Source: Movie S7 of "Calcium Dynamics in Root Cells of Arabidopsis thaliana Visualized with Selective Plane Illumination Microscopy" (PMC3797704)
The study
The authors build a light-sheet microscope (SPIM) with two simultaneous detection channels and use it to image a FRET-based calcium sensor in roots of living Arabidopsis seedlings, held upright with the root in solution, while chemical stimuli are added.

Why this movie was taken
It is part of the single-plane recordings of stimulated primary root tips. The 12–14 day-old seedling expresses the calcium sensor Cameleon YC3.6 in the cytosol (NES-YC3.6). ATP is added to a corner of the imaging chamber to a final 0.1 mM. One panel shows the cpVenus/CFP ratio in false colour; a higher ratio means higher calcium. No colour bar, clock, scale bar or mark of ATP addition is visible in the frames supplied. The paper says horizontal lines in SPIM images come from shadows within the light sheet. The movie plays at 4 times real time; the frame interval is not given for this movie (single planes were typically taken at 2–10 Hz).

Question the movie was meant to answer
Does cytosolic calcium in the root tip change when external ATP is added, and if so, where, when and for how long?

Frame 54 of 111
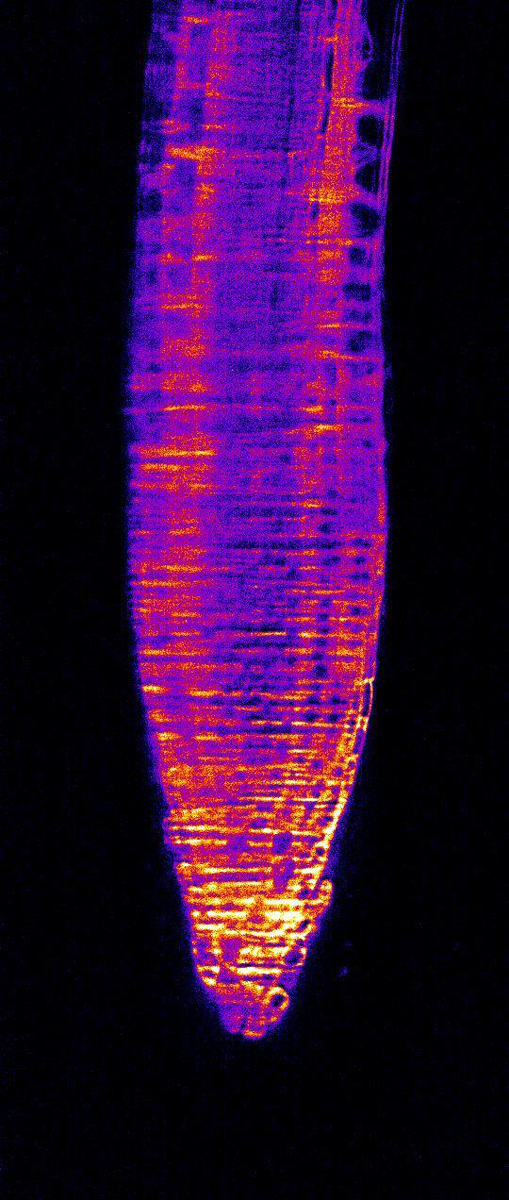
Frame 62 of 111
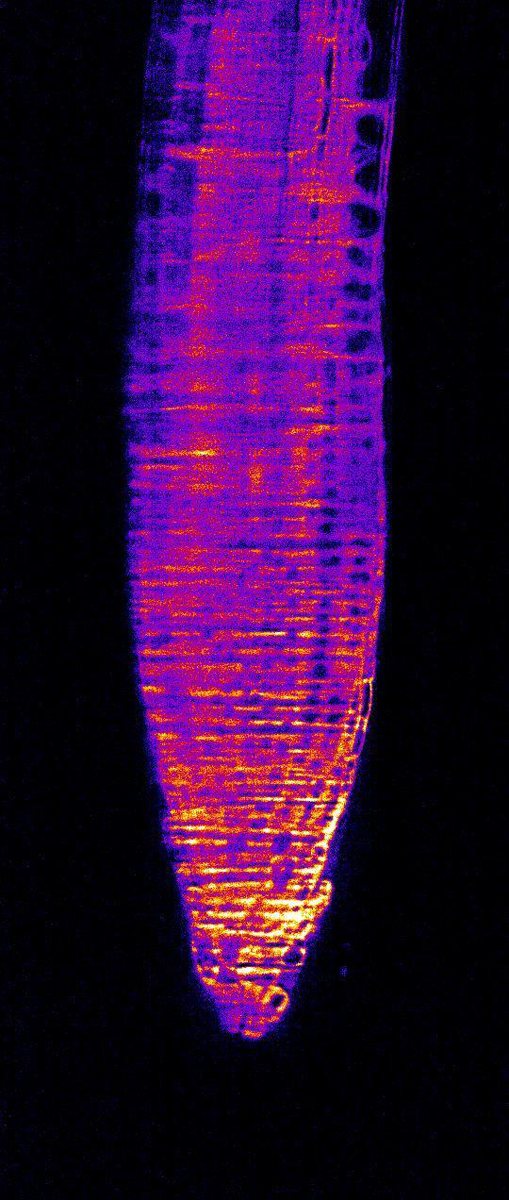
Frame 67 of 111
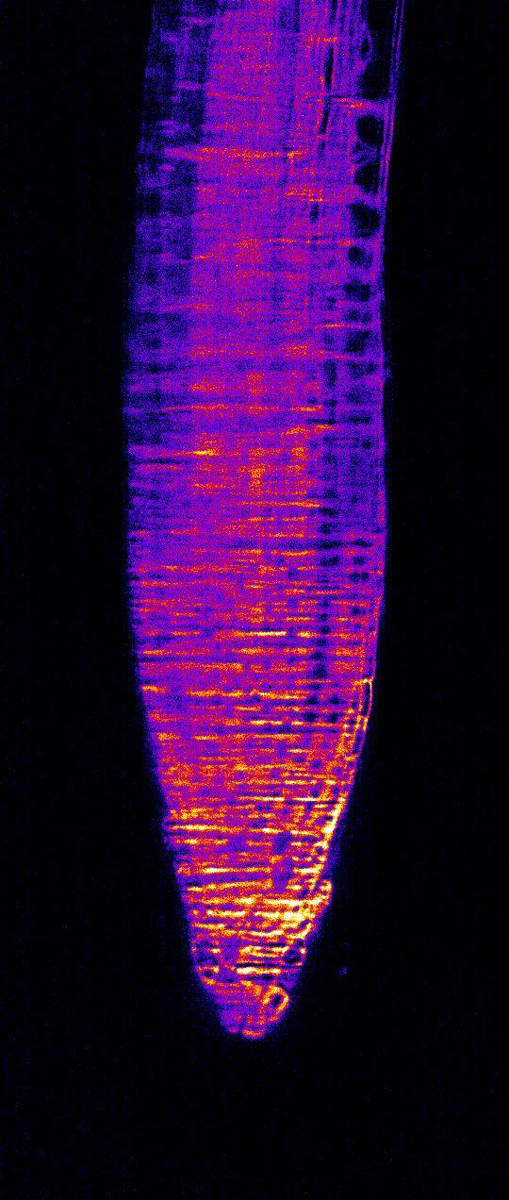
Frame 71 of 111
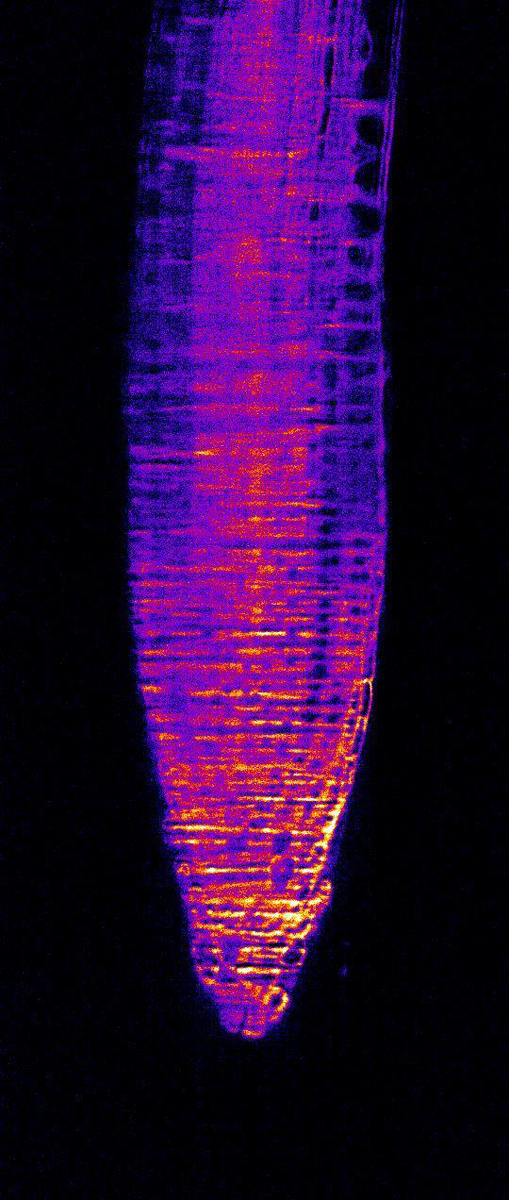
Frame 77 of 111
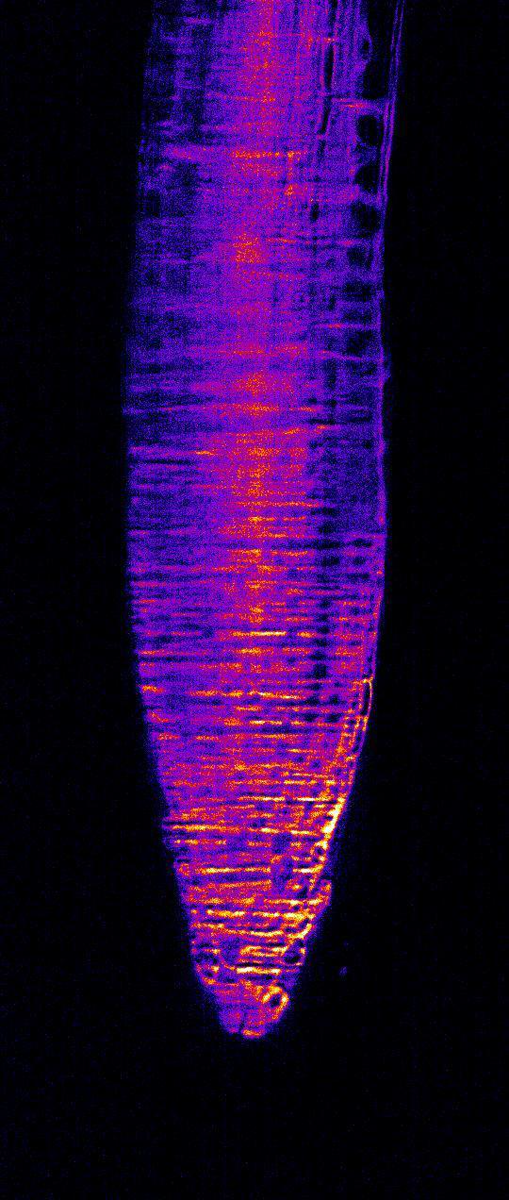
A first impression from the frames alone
A protruding surface cell makes its own late calcium transient, out of step with the outside-to-inside order. Between frames 31 and 54 this bulging cell keeps a modest NES-YC3.6 ratio in a thin rim while the cap tissue against it is near its maximum. Its rim and interior then brighten into a hook-shaped signal by frame 57, stay high through about frames 62-67, and fade by about frame 76. Adjacent cap tissue is already declining in this period, and the surrounding outlines barely move. A surface cell should meet bath ATP among the first, so a late onset does not fit simple exposure. It may be a detaching cell with few plasmodesmata or few receptors, so that it misses a relayed signal and responds late to something else such as wall stress, released metabolites or loss of membrane integrity. The notes do not mention this cell.

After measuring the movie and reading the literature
One bulging root-cap cell responds ten seconds late
When ATP was added to one Arabidopsis root, a single bulging patch of the cap surface (one cell, possibly two) stayed almost unchanged while the tissue touching it showed a strong calcium signal, and then brightened by itself about ten seconds later; the cause is untested.

The first reader saw a cell bulging from the root cap brighten late after ATP. This is there: one patch (one cell, perhaps two), in one root. The tissue touching it reaches half its rise at frame 33 and the far side of the cap at 32. The bulge reaches half-rise at 51, peaks at 59, and fades with everything else near 70. A timing map shows it as a bounded late island in an early cap. At about 0.54 s per frame, inferred from Fig. 4, the lag is about 10 s.

The most important test cannot be run: whether CFP and cpVenus moved in opposite directions, since only the coloured ratio is supplied. Nor can viability or connections to neighbours be tested. What can be checked favours a real change in the cell. Its outline stays put, local drift is below a pixel, the colour is barely saturated, and water beside it stays dark. Neighbour light can account for the small early step, but the late rise remains at +49 to +61 units whichever bleed strength is assumed.

The glutamate movie shows the same root in the same plane minutes earlier. There the neighbours rise by 49 units and the patch by 8 to 10, of which bleed predicts 4. I first read this as no response. Finer measurement goes against that: the head adds nothing, but the lower part rises 5 to 14 units beyond bleed, in a movie where the root shifts by several pixels. So the patch was weak to glutamate, not shown to be silent.

The likeliest cause, as inference, is a living cap cell that senses or shares the first ATP response poorly and makes a slower one of its own. A coat of mucilage over this cell, a signal from neighbours, or a focus effect remain possible; a death-related transient is unlikely but not excluded, as recording ends about 20 s after recovery. Its decay in step with neighbours argues against full independence. That it is being shed is read from shape alone.

No clear repeat was found in 0 of 4 other movies, none a fair match. A left-edge patch lags mildly, and a dim nucleus in another root is too weak to count.

The source paper says lateral root cap cells respond first and that single cells differ. Fig. 4 overviews include the patch, but it is not marked, plotted or mentioned. Unsynchronised single-cell ATP responses are reviewed in PMC6943698. What is left as new is a surface cap patch late to ATP: a small, single-case observation.

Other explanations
1. Optical (z-shift, another cell entering the plane, both channels rising together). Against: shift up to 0.6 px, edge within 1-2 px, same outline throughout, no like change on the same rows. For: no raw channels, and the same root clearly moved in S6. About 0.15.
2. Bleed from neighbours. Can explain the early step, not a rise that occurs while they fall; +49 to +61 units remain for any slope tried. About 0.02.
3. Local barrier (mucilage or loose sheath delaying ATP). Fits a late, slow ATP rise and a blunted glutamate response; against: tissue just beneath responded on time, so the barrier would have to cover this cell alone. About 0.18.
4. Wall stress or metabolites released by neighbours. Untestable here. About 0.08.
5. Cell-death transient. PMC7615778 describes a sharp nuclear transient mostly 3 min before nuclear-envelope breakdown; here the cell recovers, but only about 20 s follow, so later death is not excluded. About 0.07.

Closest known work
Nearest: PMC3797704 (source, opened in full): cell-to-cell differences in amplitude and delay, and a lateral root cap cell weak to glutamate but prompt to ATP. Left as new: a surface cap patch that is late to ATP itself.
PMC6943698 (passages opened): reviews 'non-synchronized single-cell' calcium oscillations under eATP, first response at lateral root cap and meristem, and warns that later responses may be delayed direct ones. Same kind of heterogeneity; no late bulging cell in the passages read.
PMC10286661 (passages opened): apical response and cell-to-cell propagation; no single cap cells in the passages read.
PMC7615778 (opened in part): calcium transient in dying root cap cells; ATP for 1 h without pH adjustment raised death at the LRC edge, pH 5.8-adjusted ATP did not. A terminal event, so different.
PMC7154840 (root cap cell release): search hit only, not opened. Searches for uncoupling of border-like cells and for late cap cells found no match; ten-paper-deep title and abstract searches cannot exclude one.

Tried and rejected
Movement, shadow rows, saturation and bleed as the cause of the late rise: rejected. Late response of all surface cells: rejected. 'No glutamate response at all': my own first conclusion from a check, withdrawn after a check, because the lower part shows a small excess. Second island at (332,815): half-rise 51-57 but with an early step, a glutamate response and slow or no decay by the end; a different behaviour. Left-edge patch at y 818-845: milder lag (43 against 33 just inside), weak glutamate response, low signal; a possible weak second example, not counted. S5 nucleus: too dim.

